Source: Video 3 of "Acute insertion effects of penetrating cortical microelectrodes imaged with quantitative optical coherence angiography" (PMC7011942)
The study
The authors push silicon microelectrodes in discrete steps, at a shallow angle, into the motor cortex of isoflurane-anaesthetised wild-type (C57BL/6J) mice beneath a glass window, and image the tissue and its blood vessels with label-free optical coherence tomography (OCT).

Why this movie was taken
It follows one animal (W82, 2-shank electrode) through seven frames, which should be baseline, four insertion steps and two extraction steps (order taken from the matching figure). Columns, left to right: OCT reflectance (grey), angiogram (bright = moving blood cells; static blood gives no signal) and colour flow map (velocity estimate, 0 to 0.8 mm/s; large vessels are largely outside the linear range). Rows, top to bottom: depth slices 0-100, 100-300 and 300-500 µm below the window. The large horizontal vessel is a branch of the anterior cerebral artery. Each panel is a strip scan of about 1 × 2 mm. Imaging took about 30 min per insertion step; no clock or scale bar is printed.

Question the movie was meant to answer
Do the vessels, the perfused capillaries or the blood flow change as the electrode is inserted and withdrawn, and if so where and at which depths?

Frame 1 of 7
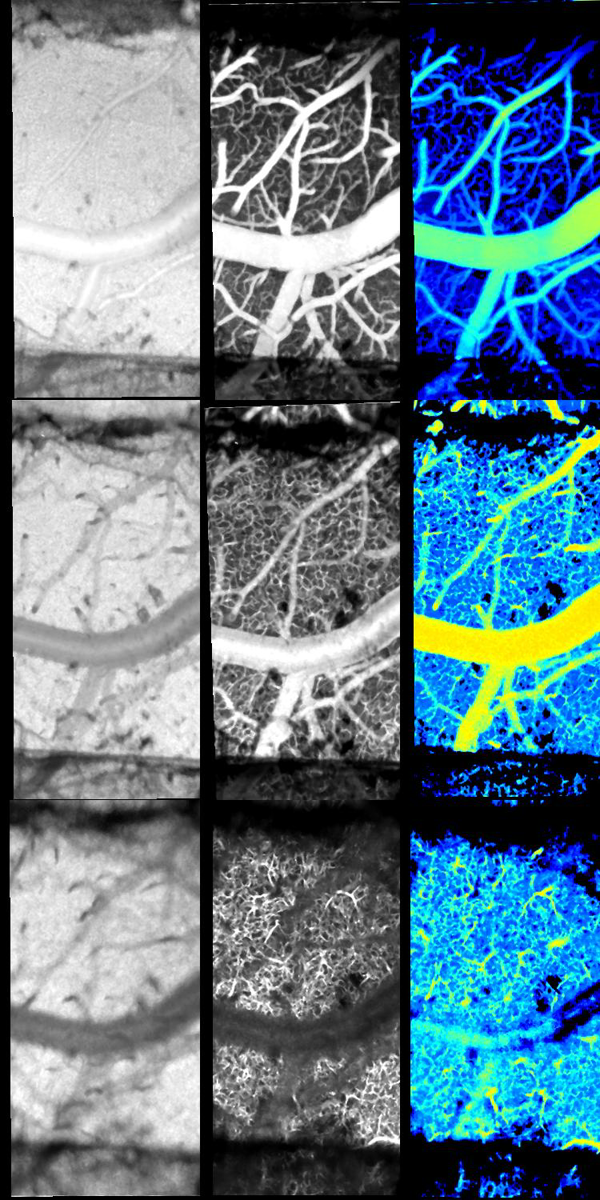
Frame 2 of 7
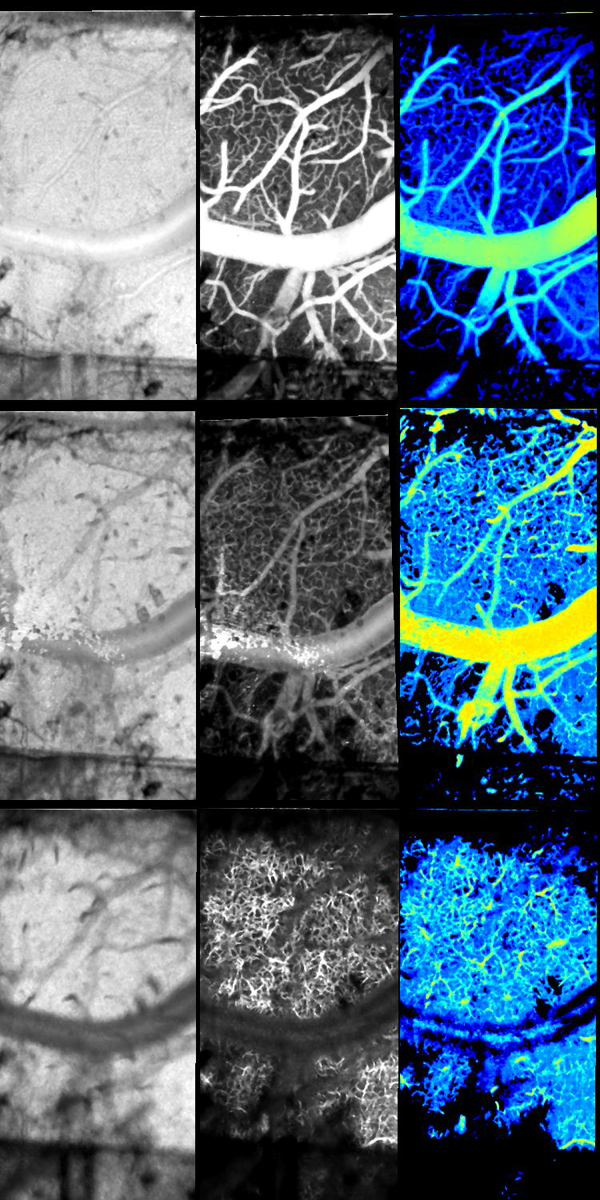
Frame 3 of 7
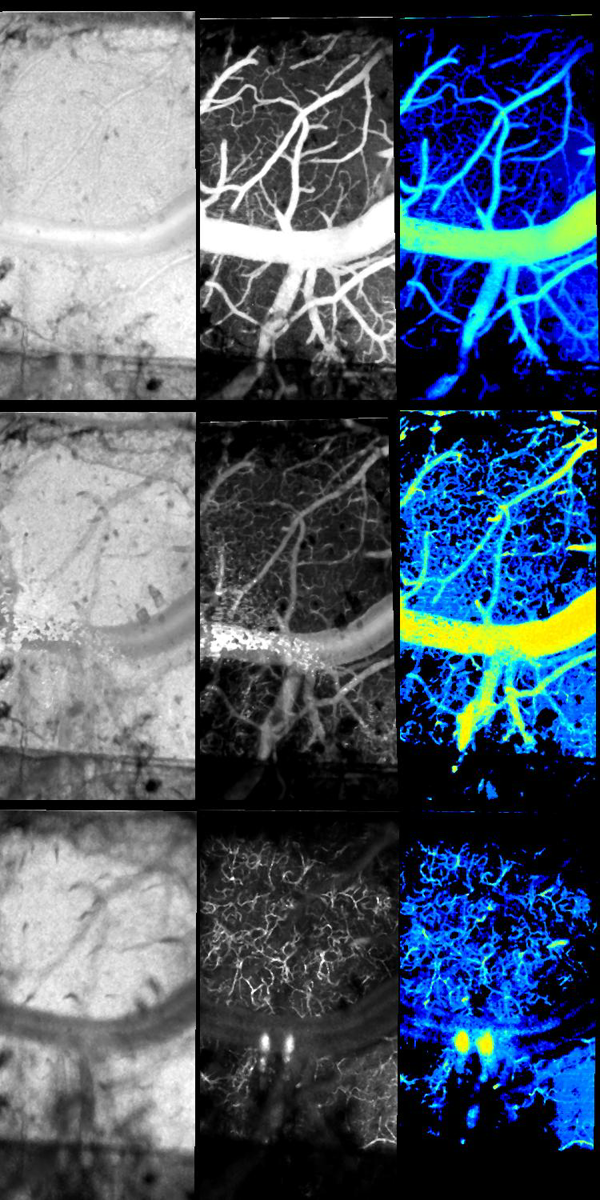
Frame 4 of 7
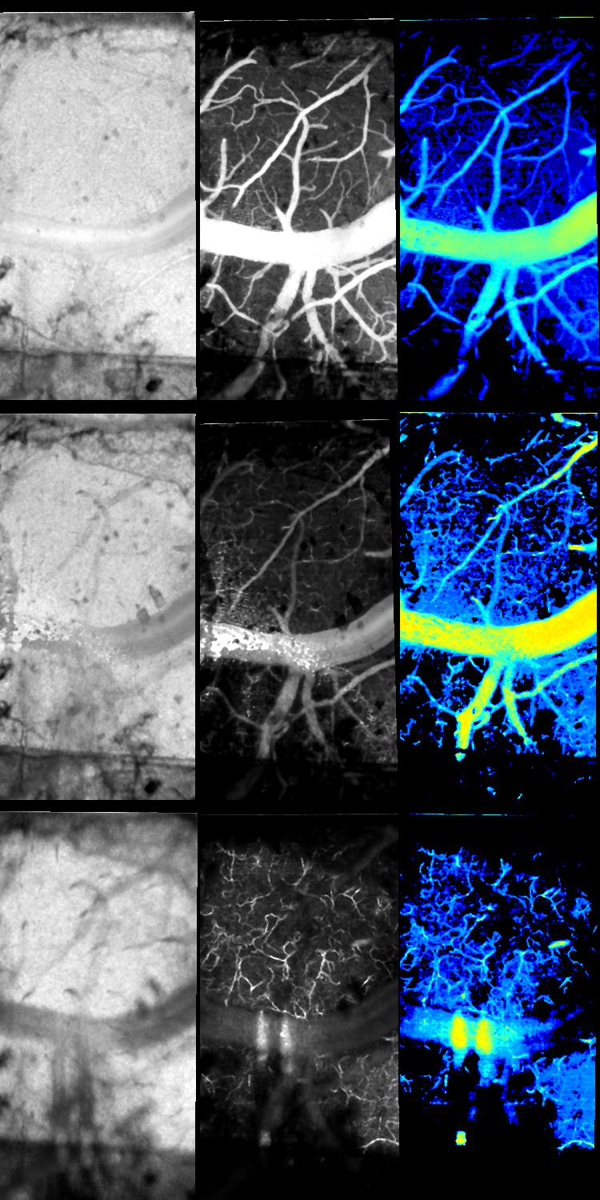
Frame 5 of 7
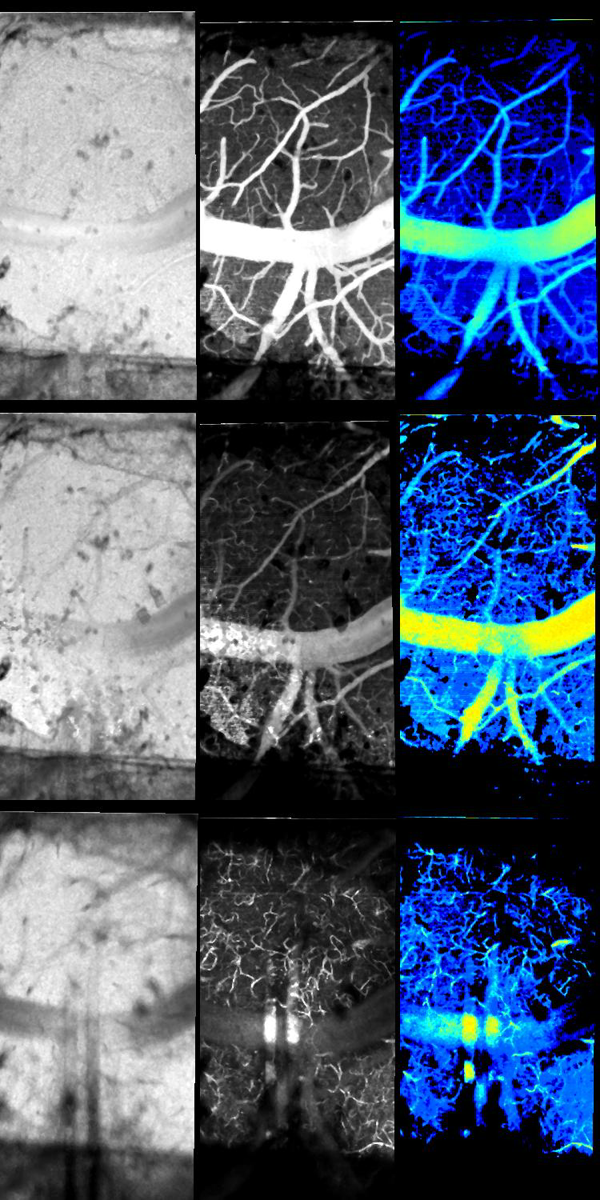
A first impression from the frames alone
Capillary flow is lost far from the shanks and off their axis, after a first step that spares this bed. Seen: far-side coverage is nearly complete in frame 2 with the shanks already visible, falls to a little over half in frame 3, and is about 48% in frame 4. Reflectance there barely changes, so shadowing is unlikely. The largest gaps are not along the shank line. Inference: lost supply, a spreading vascular response or a systemic fall fits better than local squeezing. Another movie of this study with no visible shank had coverage near 48% rising to 81%, so drift remains a serious alternative.

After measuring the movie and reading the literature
Window-wide capillary flow loss: already reported
In one mouse, capillary blood-flow signal fell across the whole imaged window when a two-pronged electrode was pushed in a second time, and partly returned after withdrawal; the authors already report this, and the apparent far-from-the-electrode pattern partly follows where the imaging signal was weakest to begin with.

In this one animal the cortex beyond the artery loses much of its visible capillary flow when the electrode is advanced. That is the source paper's own result, and the spatial twist added by the first reader is only partly borne out.

At baseline and after step 1, flow-map coverage at 300-500 µm beyond the artery is 0.98 and 0.97. It falls to 0.66 after step 2 and 0.57 after step 3, then returns to 0.72 and 0.91 after extraction; the 100-300 µm layer falls less. Reflectance is nearly flat and surviving capillaries also look slower, so shadowing alone is unlikely.

Step 1 does not truly spare the tissue. Coverage is near its ceiling, while the 100-300 µm angiogram is 41% dimmer and surface vessels are already narrower. The authors' density plot also falls at step 1. Nor is the loss confined off the shank axis: the strip in line with the shanks falls to 0.55. Coverage is lowest far right (0.25), as the reader said, but follows baseline signal (rho 0.75) more than shank distance (-0.41). Fractional angiogram loss is rather even; fractional loss in the thresholded velocity map is not, and grows with distance (rho 0.34). A single-threshold model predicts the map only partly (rho 0.51). Some unevenness is therefore unexplained.

None of 5 other movies opened (4 measured, 1 viewed) shows a window-wide fall; the two controls are stable or rise.

The paper describes a global loss most pronounced between steps 1 and 2, as the shanks pass under the ACA branch, and recovery on extraction (Fig. 7). Compression leads but is inferred. Apparent surface-vessel width falls about 27% across the far side, left and right, and recovers. Controls stay level or widen, but W83, without such a loss, also narrows to 0.88, and the reflectance shadow in W82 narrows only about 10%. Against compression, en-face ACA width barely changes, the right ACA loses signal in frames 6-7 while capillaries recover, and the lower-right deep bed does not recover. Pressure loss, constriction and a systemic fall cannot be separated without recordings that do not exist here. A single needle-prick depolarisation fits poorly, since that response in mice is described as lasting minutes.

Late frames compare partly different tissue planes (frames 5-6 correlation 0.05). Verdict: real in the main, already reported and plotted, low interest.

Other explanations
1. Vasoconstriction evoked by insertion, including spreading depolarisation, about 17%. For: field-wide narrowing; authors 'cannot rule out vessel constriction'. Against: loss persists over three roughly 30-min steps and eases on extraction; in mice the needle-prick blood-flow response is stated to last only a few minutes. Oligemia up to an hour is also described there, so repeated events are not excluded. Test needed: DC potential; cannot be run.
2. Systemic fall (pressure, CO2, anaesthesia), about 15%. For: left and right narrow alike. Against: coincidence with steps 2 and extraction; the paper says none of 4 controls decreased. Test needed: physiology records; none found in the text read.
3. Imaging artefact (focus, depth shift, per-frame scaling) as the whole cause, about 13%. For: slice-3 capillary patterns lose correlation with frame 2 (0.63, 0.35, 0.09 in frames 3-5) and with each other across frames 5-6 (0.05); coverage follows baseline signal. Against: frames 2-3 still share pattern, surface vessels narrow in an unsaturated map, partial recovery, and frame 2 has near-full coverage with shanks visible. Test needed: raw volumes; cannot be run.
4. Preparation drift as in W87: rises rather than falls, so it shows variability, not loss.

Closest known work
PMC7011942 (source, opened) is nearest: same animal, event, timing and partial reversal. Left over: the tile map of uneven coverage and the field-wide apparent surface-vessel narrowing, both from one animal and neither tied to a cause. PMC10454766 (opened at passages): blood-flow responses to spreading depression in mice, needle-prick response lasting minutes; no electrode steps. PMC9259535 (opened at passages): hypoperfusion with spreading depolarisation in ischaemic isoflurane-anaesthetised rats; different injury. PMC6991888 (search listing only): chronic electrodes and vascular remodelling.

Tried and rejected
Local-contrast ridge threshold: 0.18-0.24 in every frame despite the visible loss; insensitive, so not used. Its absolute-contrast version does fall (slice 3 >10: 0.318 to 0.170). First registration on slice-3 reflectance was wrong for frames 6-7; replaced by surface-vessel alignment (r 0.70-0.92), so per-vessel values from a check in frames 6-7 are uncertain. A check failed. ACA width from reflectance was erratic by column (slice-3 median 35 to 31 px, not relied on). Lower-right near bed stays filled in the flow map (0.98 to 0.89) while its angiogram median halves (141 to 63), so mask coverage is not pure perfusion. Searches 28-31, 34, 35 found no other stepwise-insertion capillary map.

